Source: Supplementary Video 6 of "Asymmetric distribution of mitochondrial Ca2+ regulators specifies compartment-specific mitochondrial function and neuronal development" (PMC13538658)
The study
The authors culture mouse cortical pyramidal neurons, electroporated at E15.5 and imaged at 15–21 days in vitro, and compare calcium handling by mitochondria in axons and dendrites and the proteins involved.

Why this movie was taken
It tests the role of NCLX, a mitochondrial Na+/Ca2+ exchanger, in axons. Top: control (shScramble). Bottom: NCLX knockdown by short-hairpin RNA (shNCLX). Left: false-colour fluorescence of mito-jGCaMP8m, a calcium sensor targeted to the mitochondrial matrix (brighter when calcium rises). Right: red plots of fluorescence intensity against time, drawn as the movie runs; the two intensity axes have different ranges. The axon is stimulated electrically through a nearby glass pipette (10 pulses at 10 Hz), with low-dose tetrodotoxin against spontaneous activity. Images were taken every 500 ms; the time axes run from 0 to 3 min 15 s. The scale bars' length is not stated for this movie.

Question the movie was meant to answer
Does reducing NCLX alter the mitochondrial calcium signal in axons around stimulation, and if so, how?

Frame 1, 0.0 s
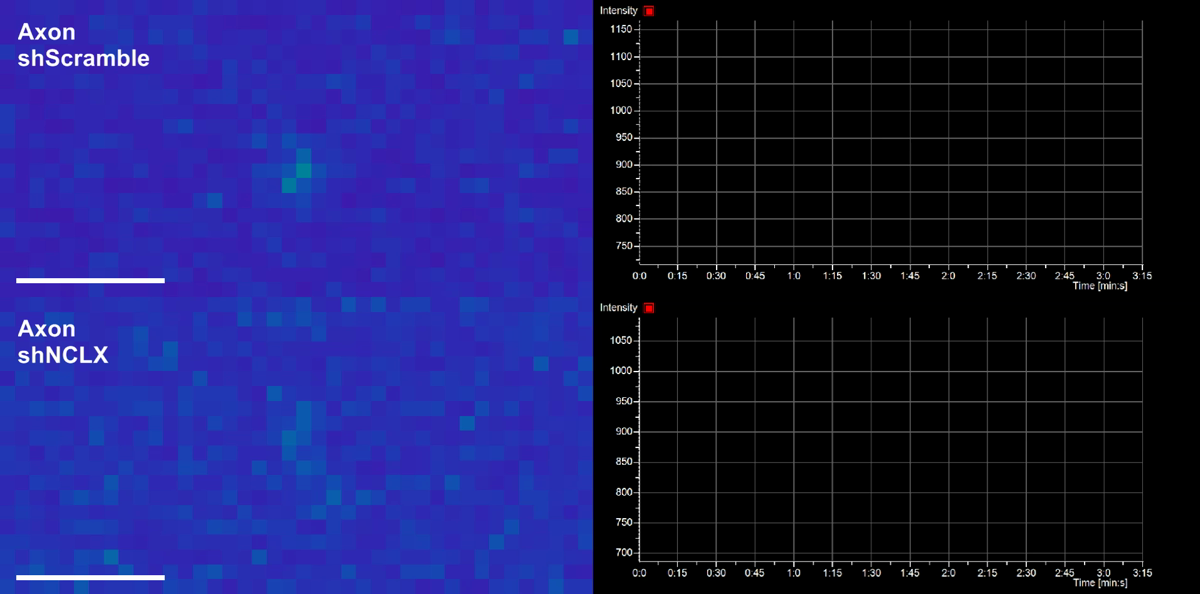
The axons of these cortical pyramidal neurons are at rest, and the matrix calcium of the mitochondrion in each field is low. In the control, mito-jGCaMP8m lifts a few pixels above background, the size expected of the short, isolated mitochondria known from cortical axons. The NCLX-knockdown mitochondrion barely stands out, and both intensity traces are still empty.

When action potentials invade an axon, voltage-gated channels admit calcium. Mitochondria take some of it up through the calcium uniporter, driven by the negative matrix potential. In other work, this uptake stimulates ATP production and limits presynaptic calcium. The matrix then has to be emptied, and NCLX is considered a main route out, trading matrix calcium for cytosolic sodium.

The ten pulses, lasting about a second, will load calcium in a brief burst, with tetrodotoxin keeping spontaneous firing low. If NCLX is mainly an exporter here, its loss should slow the decay, and might raise resting calcium or the peak. If other routes dominate, recovery should look normal. A smaller rise would instead suggest that NCLX supports uptake, directly or indirectly. The dim knockdown signal gives no sign of calcium overload at rest, but sensor expression could differ between cells, so raw brightness cannot settle resting calcium.

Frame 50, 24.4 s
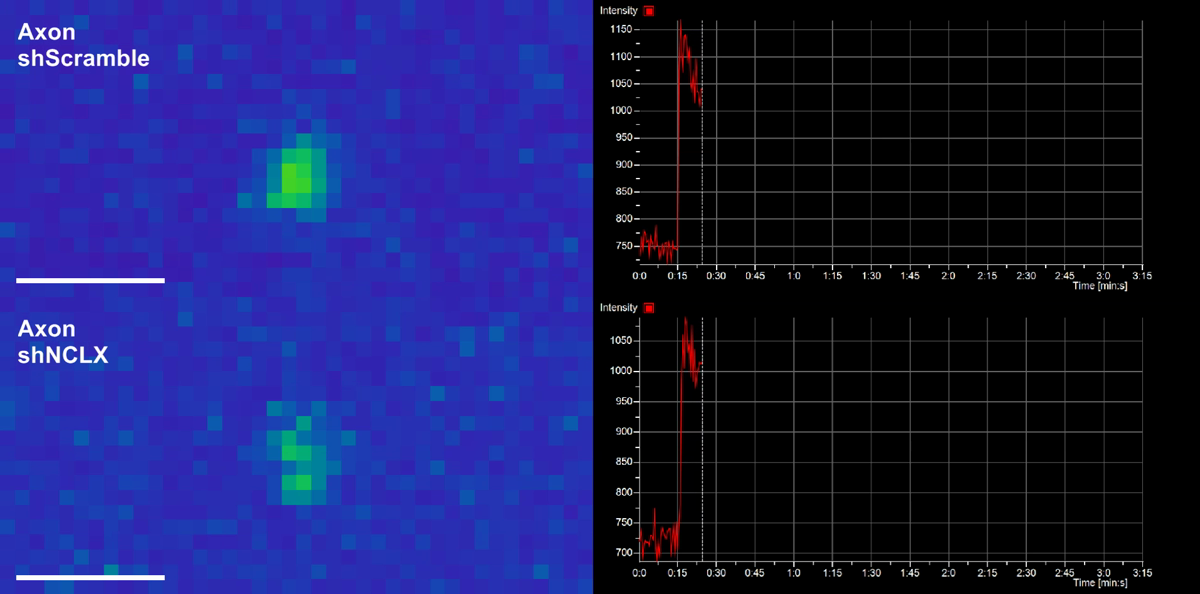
Both axonal mitochondria have just taken up a large calcium load and begun to clear it. Matrix calcium stays flat until stimulation is marked in both panels at about 15.5 to 16 s. The control's mito-jGCaMP8m then jumps within about one imaging interval, from about 750 to a mean near 1110, with peaks above 1150. The knockdown starts one image later and climbs for about 1.5 s, from about 720 to a mean near 1045, with peaks near 1090. That fits the pulse train opening axonal calcium channels, with the uniporter carrying the influx into the matrix.

The later start may only reflect when in the interval the pulses began. The slower climb could mean slower uptake, as reported in NCLX-knockout hippocampal axons (PMC8172942), but one pair of mitochondria cannot show that. The rises are of similar size in raw units, so NCLX reduction has not blocked uptake.

Clearance is much slower than loading, as expected if exchangers work more slowly than the uniporter channel. By 24 s the control has lost about a quarter of its mean rise and the knockdown about a sixth. The knockdown peaked about a second later, so the two decays cannot yet be told apart; residual NCLX or another export route could be emptying the knockdown matrix.

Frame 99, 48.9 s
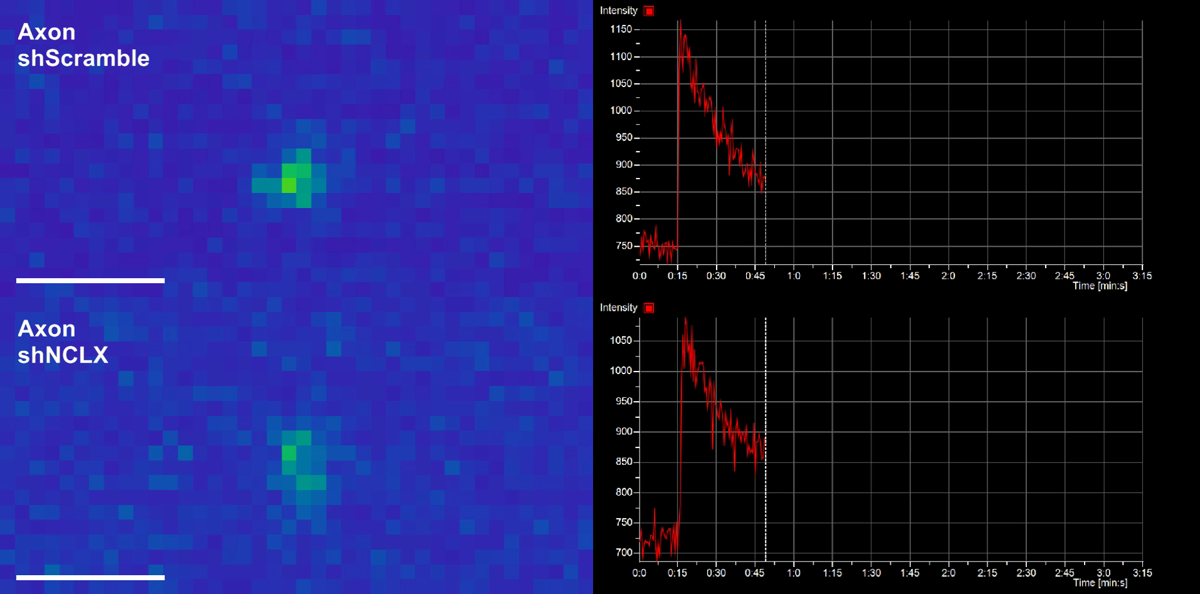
Both mitochondria keep emptying their matrix, so the knockdown mitochondrion still has a working way to export calcium, but the two decays have now parted. From 24 to 49 s, mito-jGCaMP8m falls from about 1020 to 870 in the control and from about 1000 to 870 in the knockdown. Half of the mean rise is gone about 20 s after loading in the control and about 24 s after loading in the knockdown. jGCaMP8m releases calcium in well under a second in other work (PMC10060165), so the slow fall probably reflects export and calcium buffering in the matrix, not sensor lag.

Both declines slow as they proceed, as expected when export weakens with falling matrix calcium, but the knockdown flattens more from about 40 s. By 49 s the control retains about a third of its mean rise and the knockdown about 45%. Averaged over several seconds, that gap is well beyond the scatter of either trace, although it comes from one mitochondrion each and could be ordinary variation between them. A severe block of export now looks unlikely; residual NCLX, another exchanger and a partial slowing all remain possible. Whether the knockdown reaches baseline will be more telling.

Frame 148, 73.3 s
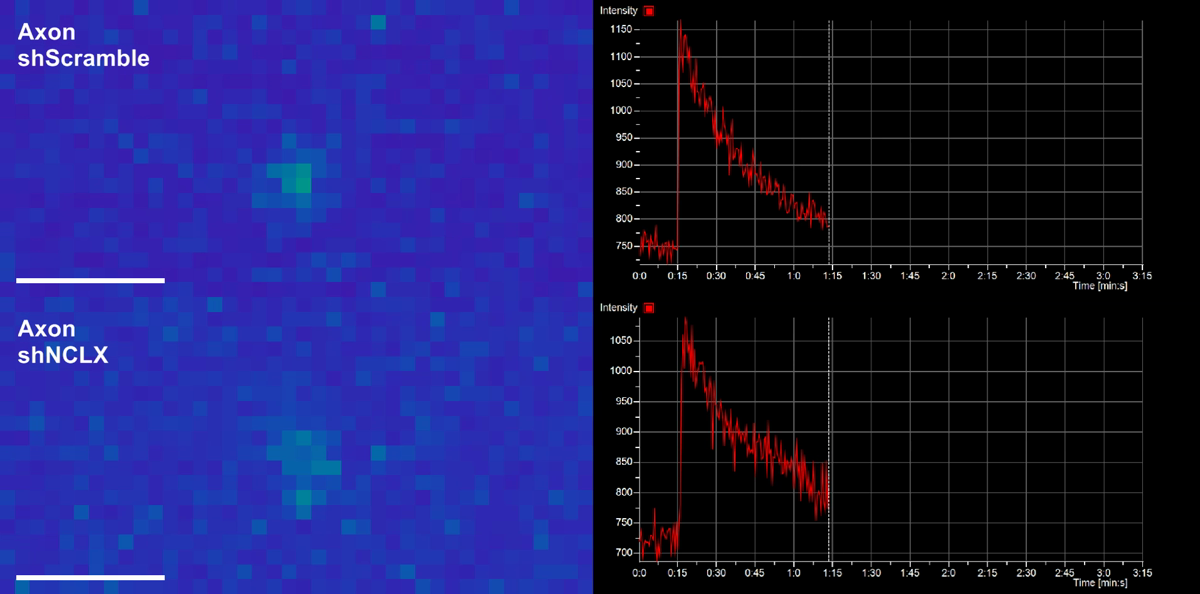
Both mitochondria go on draining calcium, and the knockdown matrix is clearly the slower of this pair. In the control, mito-jGCaMP8m falls smoothly from about 870 to 800, leaving about a seventh of its mean rise above the resting 750. The knockdown lingers near 850 at about one minute, with more than a third of its rise remaining against about a fifth in the control, then slips to around 800, still about a quarter above its resting 720.

The flattening since 40 s was therefore a slow stretch, not a plateau: calcium is not trapped. A lag like this would fit reduced NCLX with residual exchanger or another route, perhaps proton-coupled exchange, carrying the rest. The knockdown trace swings by 50 units or more from image to image, but its average stays above the control's for the whole interval, so trace noise alone does not explain the gap. Ordinary variation between mitochondria still could. Bleaching could add to either late fall. So far NCLX looks at most partly responsible for clearance here.

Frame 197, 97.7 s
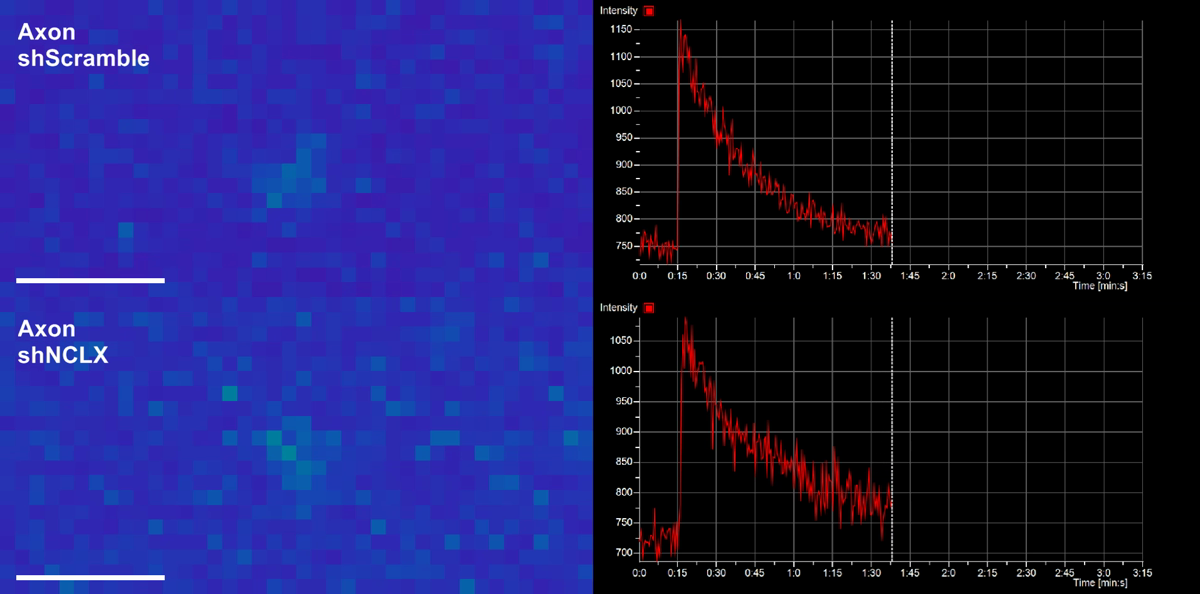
The control mitochondrion has nearly restored its resting matrix calcium, while the knockdown matrix still holds a small remainder and is losing it slowly. In the control, mito-jGCaMP8m eases from about 800 to 770, leaving roughly 5% of its rise above the resting 750. The knockdown averages about 810 early in this interval and 785 by its end, still about a sixth of its rise above 720. Its brief jump to about 875 near 75 s matches the scatter of this trace, so it is not evidence of new uptake.

The knockdown takes until about 84 s to fall to a fifth of its rise, a level the control reached near 60 s. Bleaching would lower the signal, and the background beside the mitochondrion is steady, so neither explains the remainder, though a focus change could. A slow tail is what weaker export would leave once matrix calcium is low, but slow release from matrix buffers or ordinary variation between mitochondria could do the same. Most of the load has left despite the knockdown, so export here is slower, not blocked.

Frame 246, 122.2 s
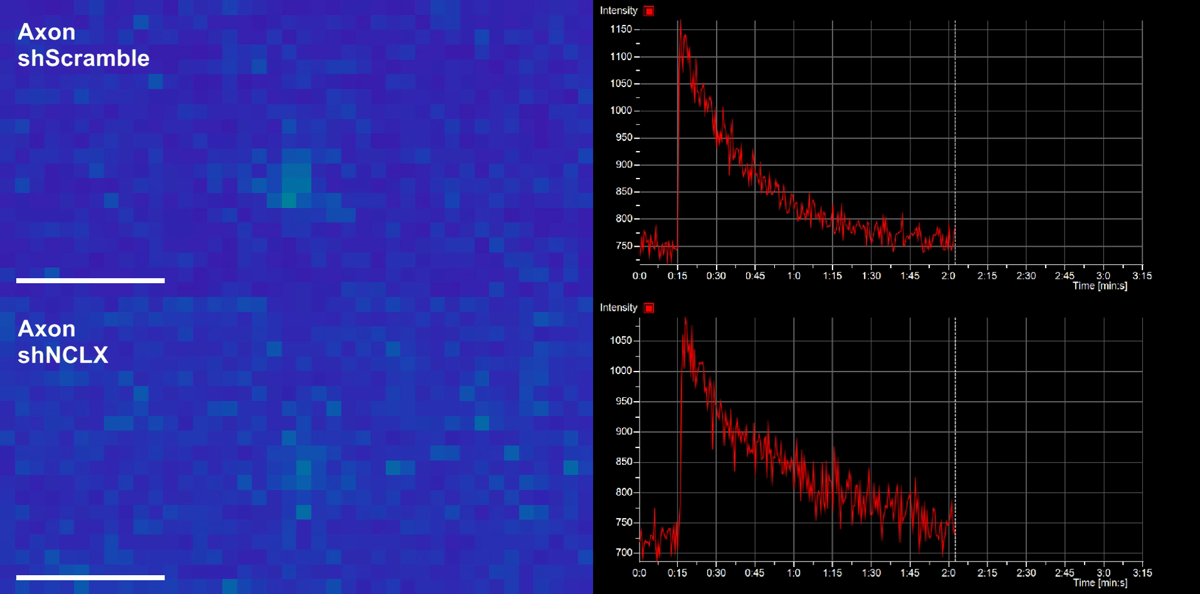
The knockdown mitochondrion has now unloaded nearly all of its calcium, so the remainder seen earlier was delayed rather than retained. Its mito-jGCaMP8m signal averages about 775 until roughly 110 s, then drifts to about 745, with dips near 700 that overlap the pre-stimulus scatter around 720. The control changes little, easing from about 770 to 760, within the range of its own resting fluctuations.

The control follows a smooth decay that has nearly flattened by about 90 s, while the knockdown keeps falling for some 20 to 30 s longer. Fewer exchangers could stretch the late phase this way, with residual NCLX or another route finishing the job. Bleaching could exaggerate the knockdown's final drop, although the control shows no fall below rest. The lag between these two mitochondria is larger than the noise, but variation from one mitochondrion to another could produce it without NCLX. The pair therefore supports near-complete recovery after a delay in the knockdown; how much NCLX protein remains is not shown.

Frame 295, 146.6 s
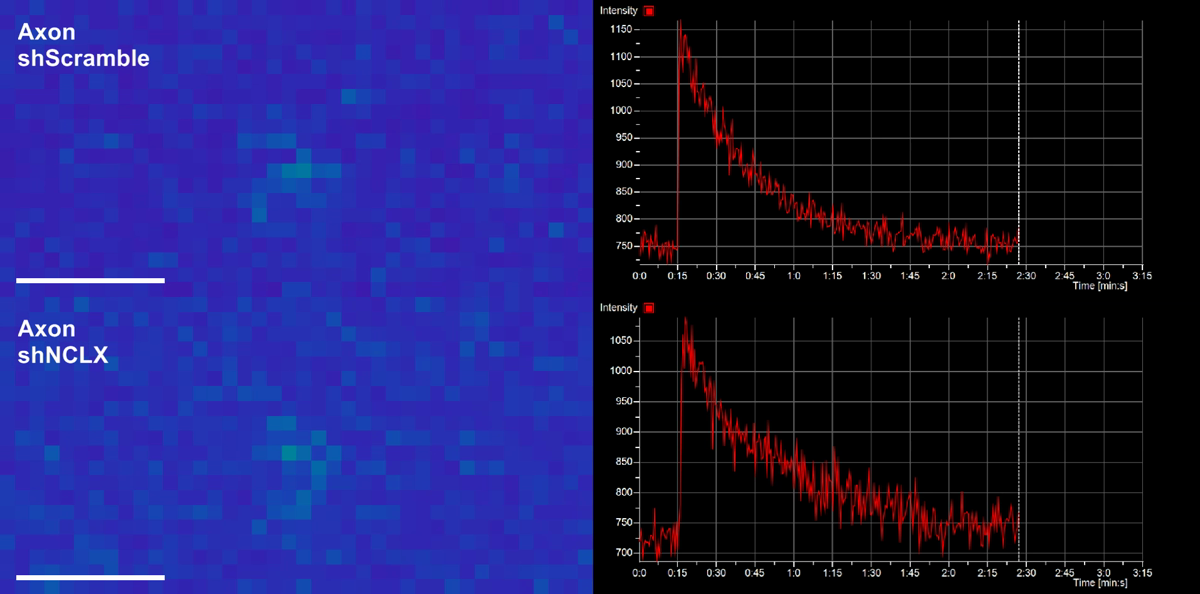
Both mitochondria have stopped losing calcium measurably, so uptake and export are probably close to balanced again at rest. The control's mito-jGCaMP8m signal settles near 755, within its pre-stimulus scatter. The knockdown holds near 750 from about two minutes onward, swinging between roughly 700 and 800 with no lasting trend. Neither matrix shows a new calcium rise, as expected with stimulation over and spontaneous firing suppressed.

The knockdown's fall has ended about 25 units above its resting average of 720, or some 7% of its rise. Weaker export could leave the resting balance slightly higher, and the background beside the mitochondrion is steady. But the resting level comes from only 15 s of noisy trace, and a small focus change could create this offset. Near-complete recovery is therefore the safer reading. The levelling also argues against strong bleaching as the cause of the knockdown's late decline. Any NCLX effect in this pair lies mainly in how long clearance takes.

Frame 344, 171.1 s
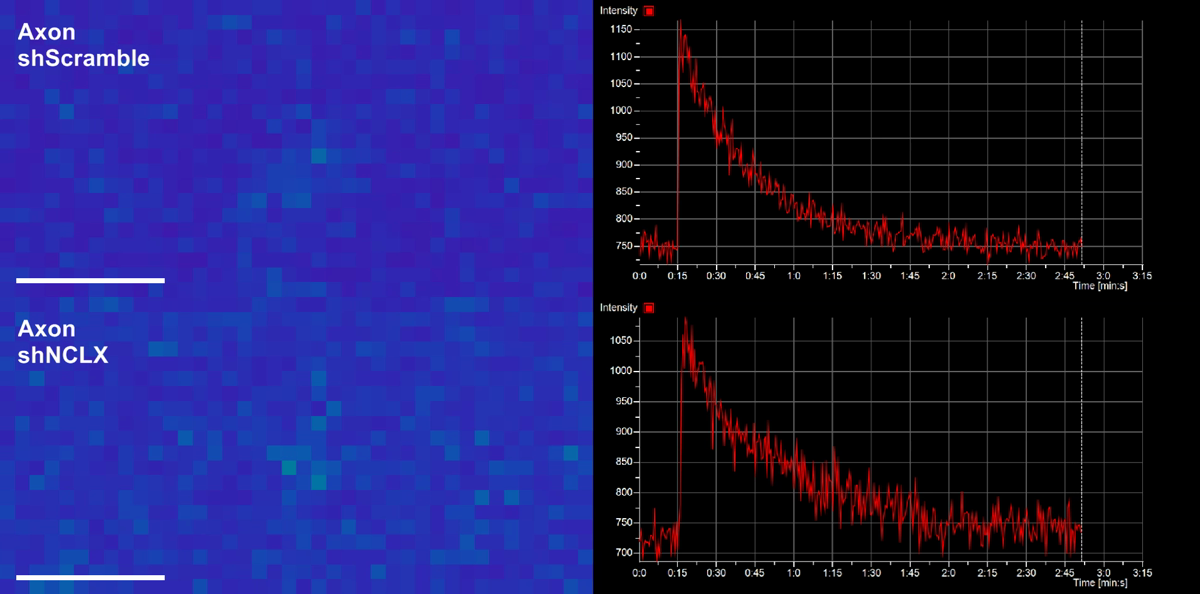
Both mitochondria stay at their resting calcium balance, with no measurable net uptake or export for another 25 s. The control's mito-jGCaMP8m signal averages about 745 to 750, level with its pre-stimulus state. The knockdown still swings between roughly 695 and 785 around 740 to 745. Each organelle brightens and fades from image to image, but the traces show no sustained rise, so this is probably photon noise near the detection limit rather than calcium events.

The knockdown has now held steady for about 50 s, some 20 to 25 units above its early average, while the control has returned fully. That persistence makes a still-draining remainder less likely. A slightly raised set point from weaker export remains possible, but the short, noisy baseline and possible drift leave it unproven. The control's return without a clear undershoot also suggests little bleaching. The stable end state adds no new evidence for an NCLX effect beyond the modest delay in clearance.

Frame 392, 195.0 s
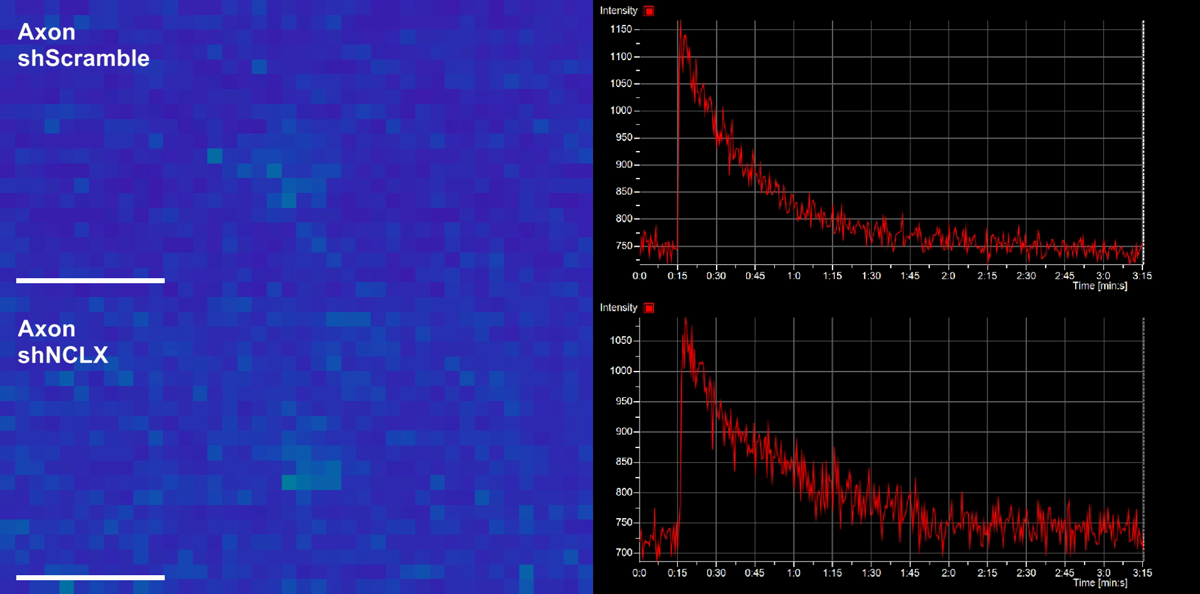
Neither mitochondrion shows a calcium event in these last 24 s, so both end the recording close to their resting balance of uptake and export. The control's mito-jGCaMP8m signal eases to about 740, perhaps 10 units below its early average. The knockdown stays near 740, about 15 to 20 units above its own, with swings still overlapping its pre-stimulus scatter. The background beside the control stays level, so its slight undershoot points to a little bleaching or a focus change at the mitochondrion. Either could partly hide a slightly raised knockdown set point, but neither proves one.

Over the whole recording, NCLX knockdown spared rapid calcium uptake and near-complete clearance in this axonal mitochondrion, but clearance was slower, with a decay time constant of about 38 s against 29 s and the gap opening mainly after 40 s. NCLX is therefore probably not the only way out here, unless enough exchanger survived the knockdown. The delay is well resolved in this pair, but another untreated axonal mitochondrion filmed in this study clears with a time constant of about 22 s, so mitochondria differ by a similar factor without knockdown. Replicates and a measure of remaining NCLX would separate the two.

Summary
Action potentials open axonal calcium channels, and mitochondria take up part of the influx, probably through the uniporter. Exporters, thought to include NCLX, then empty the matrix. Both mitochondria rested at low matrix calcium until stimulation at about 15.5 s. The control's mito-jGCaMP8m then rose within about half a second, from about 750 to peaks above 1150; the knockdown started one image later and climbed over about 1.5 s, from about 720 to nearly 1090. Clearance was far slower: half of the mean rise was gone after about 20 s in the control and 24 s in the knockdown, and at 49 s about a third remained in the control and 45% in the knockdown. The control was nearly at rest by 98 s, when the knockdown still held about a sixth of its rise. The knockdown levelled off around two minutes. Neither matrix then showed another calcium event; by 195 s the control lay near or slightly below its starting signal and the knockdown 15 to 20 units above its own.

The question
The movie answers this partly. NCLX knockdown did not prevent rapid uptake or produce an obviously larger peak: rises to the peak were about 410 units in the control and 365 in the knockdown, though raw units depend on sensor expression. Recovery was nearly complete in both, but slower in the knockdown: its decay time constant was about 38 s against 29 s, and it fell to a fifth of its rise at about 84 s against 60 s. The 48.9 s frame shows the decays parting; 97.7 s shows the knockdown lagging; 146.6 and 195.0 s show it levelled near rest. The lag is beyond the noise of these traces and is in the direction expected if NCLX exports calcium. It cannot be credited to NCLX from this pair alone. Another untreated axonal mitochondrion filmed in the study decays with about 22 s, and the study's dendrite pair differs even more (about 40 s against 62 s), although the study reports no knockdown effect in dendrites. Work on NCLX-knockout hippocampal axons also found slower efflux, with smaller and slower uptake and raised resting calcium (PMC8172942); this pair shows only the slower efflux clearly.

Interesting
First, a train of about one second left matrix calcium raised for about a minute or more. Axonal mitochondria could thus carry a record of recent firing, perhaps prolonging ATP production. The persistence is clear; its function is a guess. Repeated trains at varied intervals, with an ATP sensor, would test it.

Second, the knockdown's lag appeared mainly after 40 s, when matrix calcium was already falling. NCLX might matter more at low calcium load, with another route handling high load. Confidence is low. Fitting decays from many mitochondria after 1 to 50 pulses, with knockdown rescue and altered cytosolic sodium, would test this.

Third, the knockdown settled slightly above its early average while the control did not. Weaker export could raise the resting set point. The image background is steady, but a focus change or the short baseline could explain the offset; confidence is very low. Longer baselines, unstimulated controls and a ratiometric or lifetime-based matrix sensor would help.

